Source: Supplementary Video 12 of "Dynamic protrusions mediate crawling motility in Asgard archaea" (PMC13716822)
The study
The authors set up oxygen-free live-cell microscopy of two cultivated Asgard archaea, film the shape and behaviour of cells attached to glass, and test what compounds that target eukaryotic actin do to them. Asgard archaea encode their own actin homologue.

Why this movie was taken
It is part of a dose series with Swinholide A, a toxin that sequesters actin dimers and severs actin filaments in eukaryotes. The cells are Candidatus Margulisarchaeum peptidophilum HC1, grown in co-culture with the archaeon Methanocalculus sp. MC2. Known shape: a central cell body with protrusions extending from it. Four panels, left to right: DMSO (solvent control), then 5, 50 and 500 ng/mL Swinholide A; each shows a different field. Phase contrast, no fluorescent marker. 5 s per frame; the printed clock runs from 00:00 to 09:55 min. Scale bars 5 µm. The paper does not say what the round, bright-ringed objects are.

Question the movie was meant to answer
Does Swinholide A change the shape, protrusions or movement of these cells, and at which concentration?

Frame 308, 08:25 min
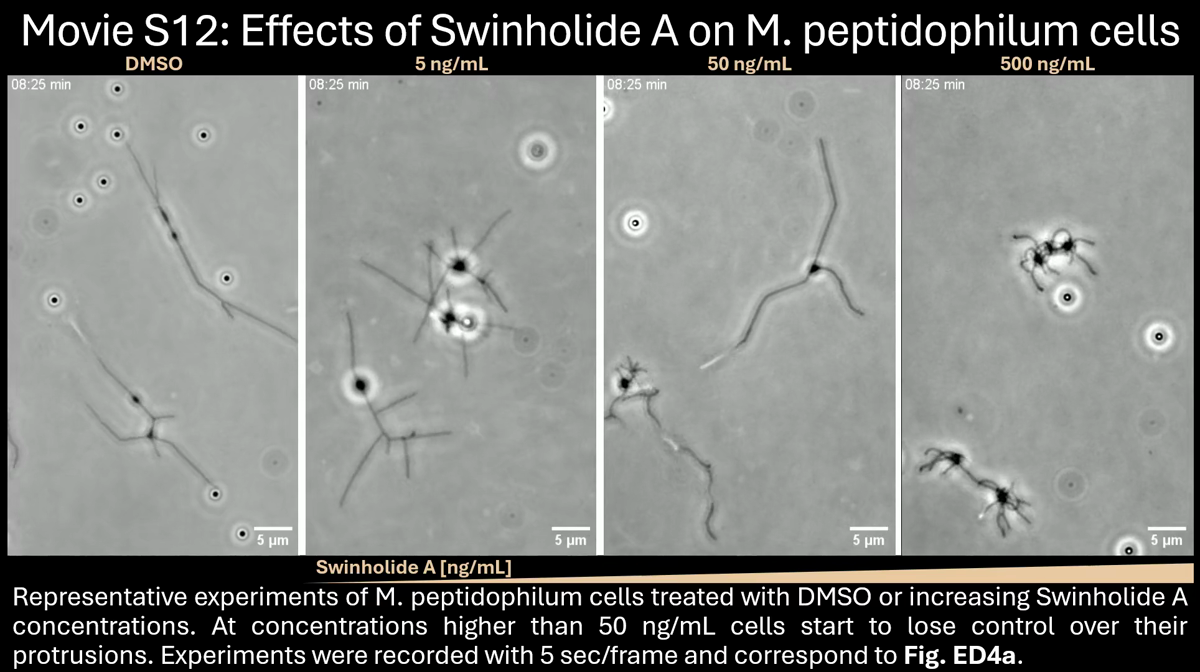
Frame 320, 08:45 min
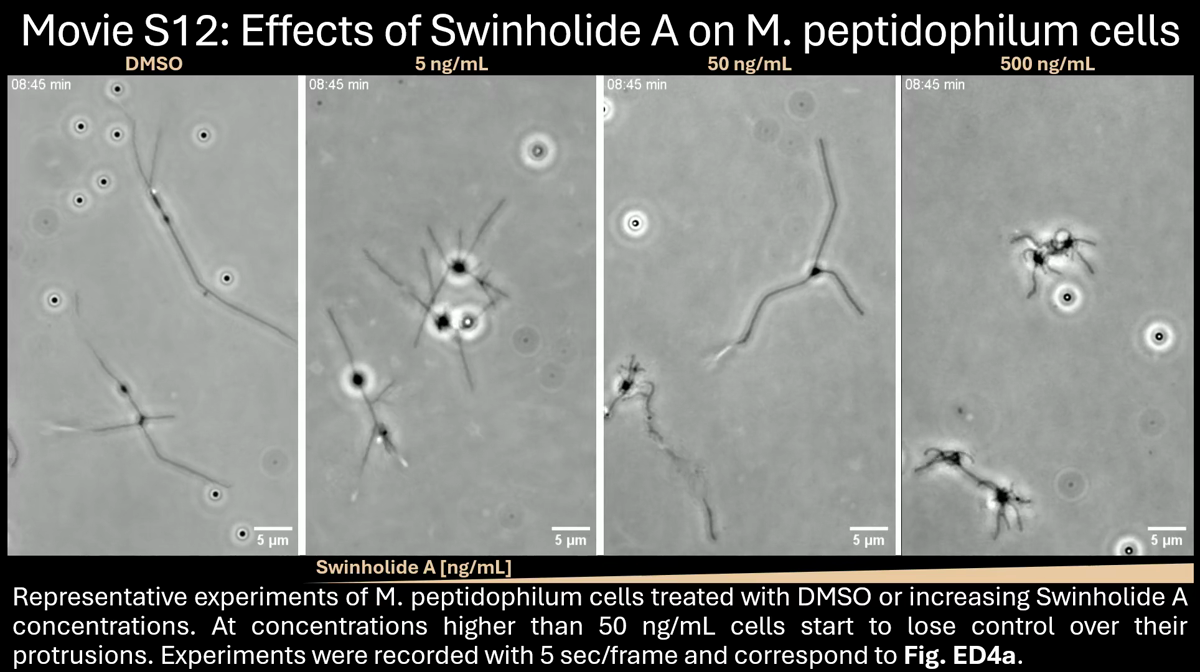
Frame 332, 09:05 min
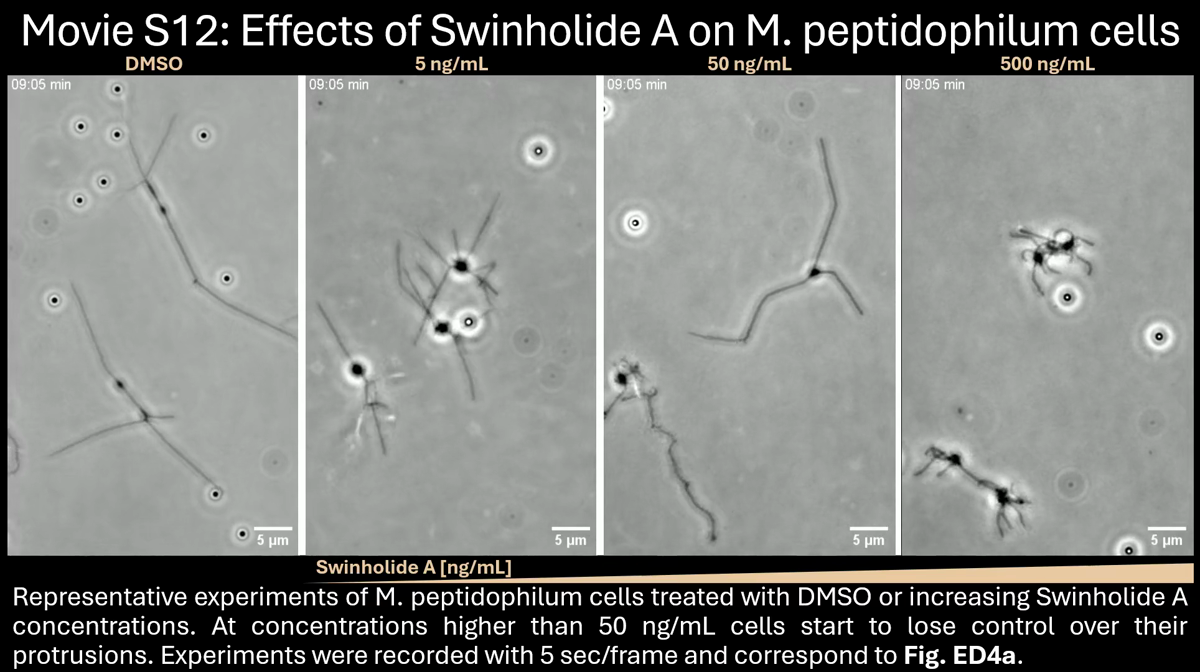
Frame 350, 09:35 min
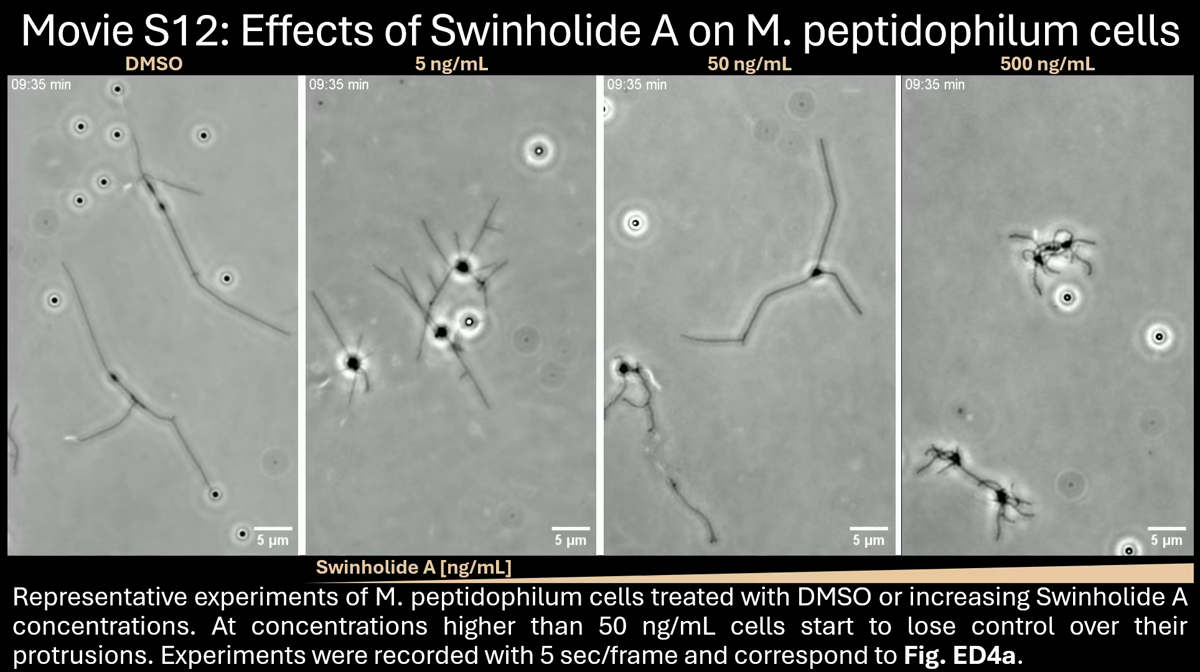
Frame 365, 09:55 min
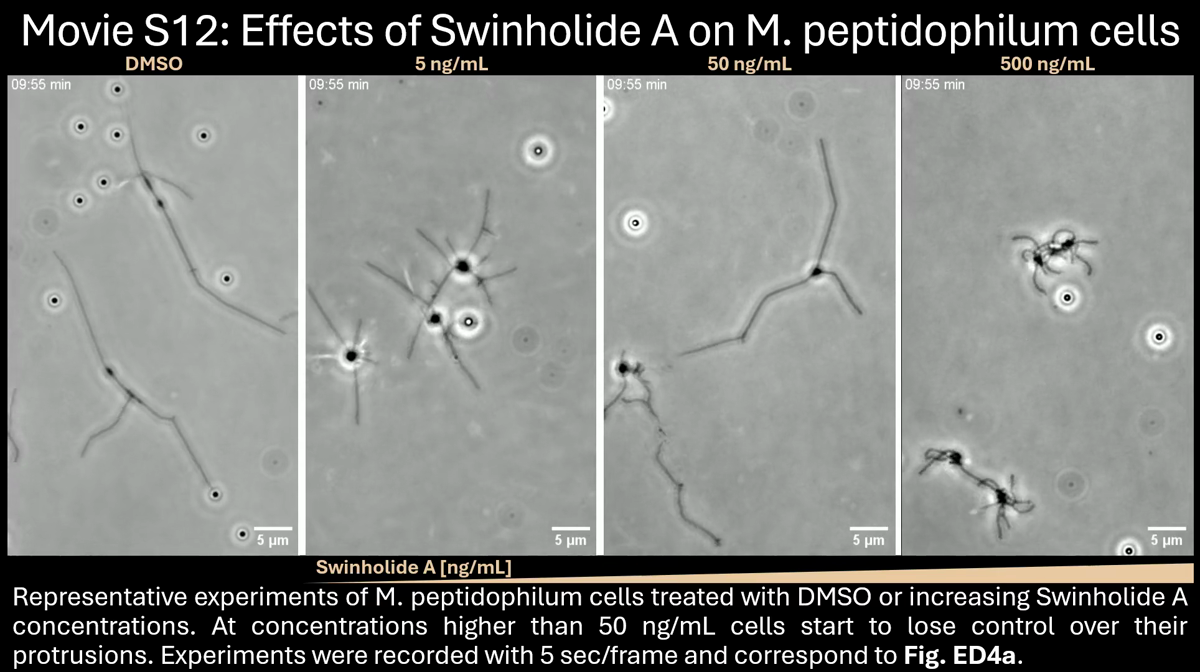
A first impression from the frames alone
A side stub travels along the trailing arm toward the body, as if the arm slides through its own bend. Seen: a short stub on the rear arm lies beyond the bend at 08:25, nearer to it at 08:45-08:50, at it by 09:05, and slightly on the body side at 09:25, where it stays until 09:55. By eye it moves several micrometres along the arm, while the arm's corner stays in nearly the same place relative to the round object. The rear end, past the field edge at 08:25, is in view by 09:25. Inference: the stub is a natural mark on the membrane. The rear arm may be hauled forward along its own track, rather than only disassembling at its tip while the rest stays fixed. A corner that stays put while the arm passes through it would suggest a local guide or grip point on the glass. The notes describe rear shortening but not this sliding. Alternative: one stub withdraws while others form further along.

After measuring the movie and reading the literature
A side stub moves past a fixed bend
In one untreated Asgard archaeal cell, the stub of a shrunken side branch moved about 5 to 6 micrometres along the trailing arm towards the cell body, past a bend that stayed still on the glass; whether the arm itself slid or only the branch point did is not settled.

The deciding test could not be run: there is no second mark on the arm, and its rear end lay outside the panel during the main movement. So the movement is confirmed, but not its cause.

The first reader saw a small stub on the trailing arm of an untreated cell move toward the body past a bend that stayed still. This is real in one cell, 1 of 3 shrunken side branches followed. The stub is the remnant of a side branch that shortens, image by image, with no gap and no replacement. Once only a stub remains, it moves 4.7 µm in 35 s, about 8 µm/min, toward the body (frames 314-335). Starting at 311 gives 6.5 µm, probably too much because the branch was still long. The bend stays within about 0.7 µm and the nearby round object is fixed. A second bend estimate lies 10-15 pixels closer to the body, but in the images the stub ends on the body side.

Earlier, while the side branch was long, its base stayed put and the body moved 6.8 µm away, stretching or lengthening the arm between them to 11-12 µm. The timing suggests that the branch was an anchor; that is inference.

Did the arm itself slide? Body and stub steps correlate during the movement (0.71), and body, stub and rear tip later shift together (body-stub r=0.92, stub-tip r=0.82, 10 images). This favours a moving shaft. Against it, the stub outran the body, and late movements grow larger toward the rear tip, the reverse of an arm towed from the body alone. In the lower control cell a stub stayed pinned while the body advanced, and a junction moved outward along a side arm. In Video 11 a knob moved toward a stationary body, with no independent bend. Thus the branch point may have slid along a membrane tube while the shaft stayed still. I put shaft movement at about 55% and branch-point sliding at about 40%.

The paper reports rear detachment, pulling and retraction, with kymographs stabilised on the body. In the passages read I found no stub passing a fixed bend; its figures could not be opened. Moving vertices under tension are known in axons and ER tubules. What is left as new is one track in one cell: a new case of a known kind.

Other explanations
A. The branch point slides along a fluid membrane tube while the shaft stays in place, about 40%. For: in the lower DMSO cell a junction moves outward along a side arm by about 25 px (by eye) in about 10 s (335-341); in Video 11 a knob moves toward a body that does not move; tension-driven junction sliding is known in ER. Against: late co-movement of body, stub and tip, and the body-stub step correlation; neither is decisive. B. One stub withdraws and another forms, under 3%: continuous in every 5 s image. C. Drift, under 1%: round object fixed. D. Round object holds the bend: unlikely, about 3.4 µm away with no visible contact. E. Tip shortening only with a still shaft: needs A to explain the stub; partial tip shortening can coexist with either reading.

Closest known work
Nearest opened: PMC13716822 (source), same organism; rear detachment, pulling and retraction of branched protrusions. Left as new: one laboratory-frame track of a branch remnant past a stationary bend. PMC5478281 (opened): axon zipper vertices move at about 0.3-2 µm/min under tension and adhesion; similar mobile vertices, but between two eukaryotic axons. PMC11494354 (opened): tension-driven sliding of three-way ER tubule junctions; supports rival A, but intracellular and eukaryotic. PMC9834061 (search abstract only): actin-based cytoskeleton of L. ossiferum. Migrasome/retraction-fibre and uropod papers (titles and abstracts only): related rear-membrane behaviour, no match seen.

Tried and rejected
Off-axis stub detection in a check failed after frame 335 and was replaced by a fixed-path kymograph. On re-check, the 311 point in a check probably overstates the start position, so speeds and span change are now taken from 314. A check's curvature-based bend disagrees with the line-fit bend by 10-15 px and is reported. Tip values before 335 are edge-limited and unused; 341/344 are confounded by a neighbouring arm. Drift, repeated frames and stub replacement were rejected. My earlier elastic-recoil argument (fastest at first) is withdrawn.

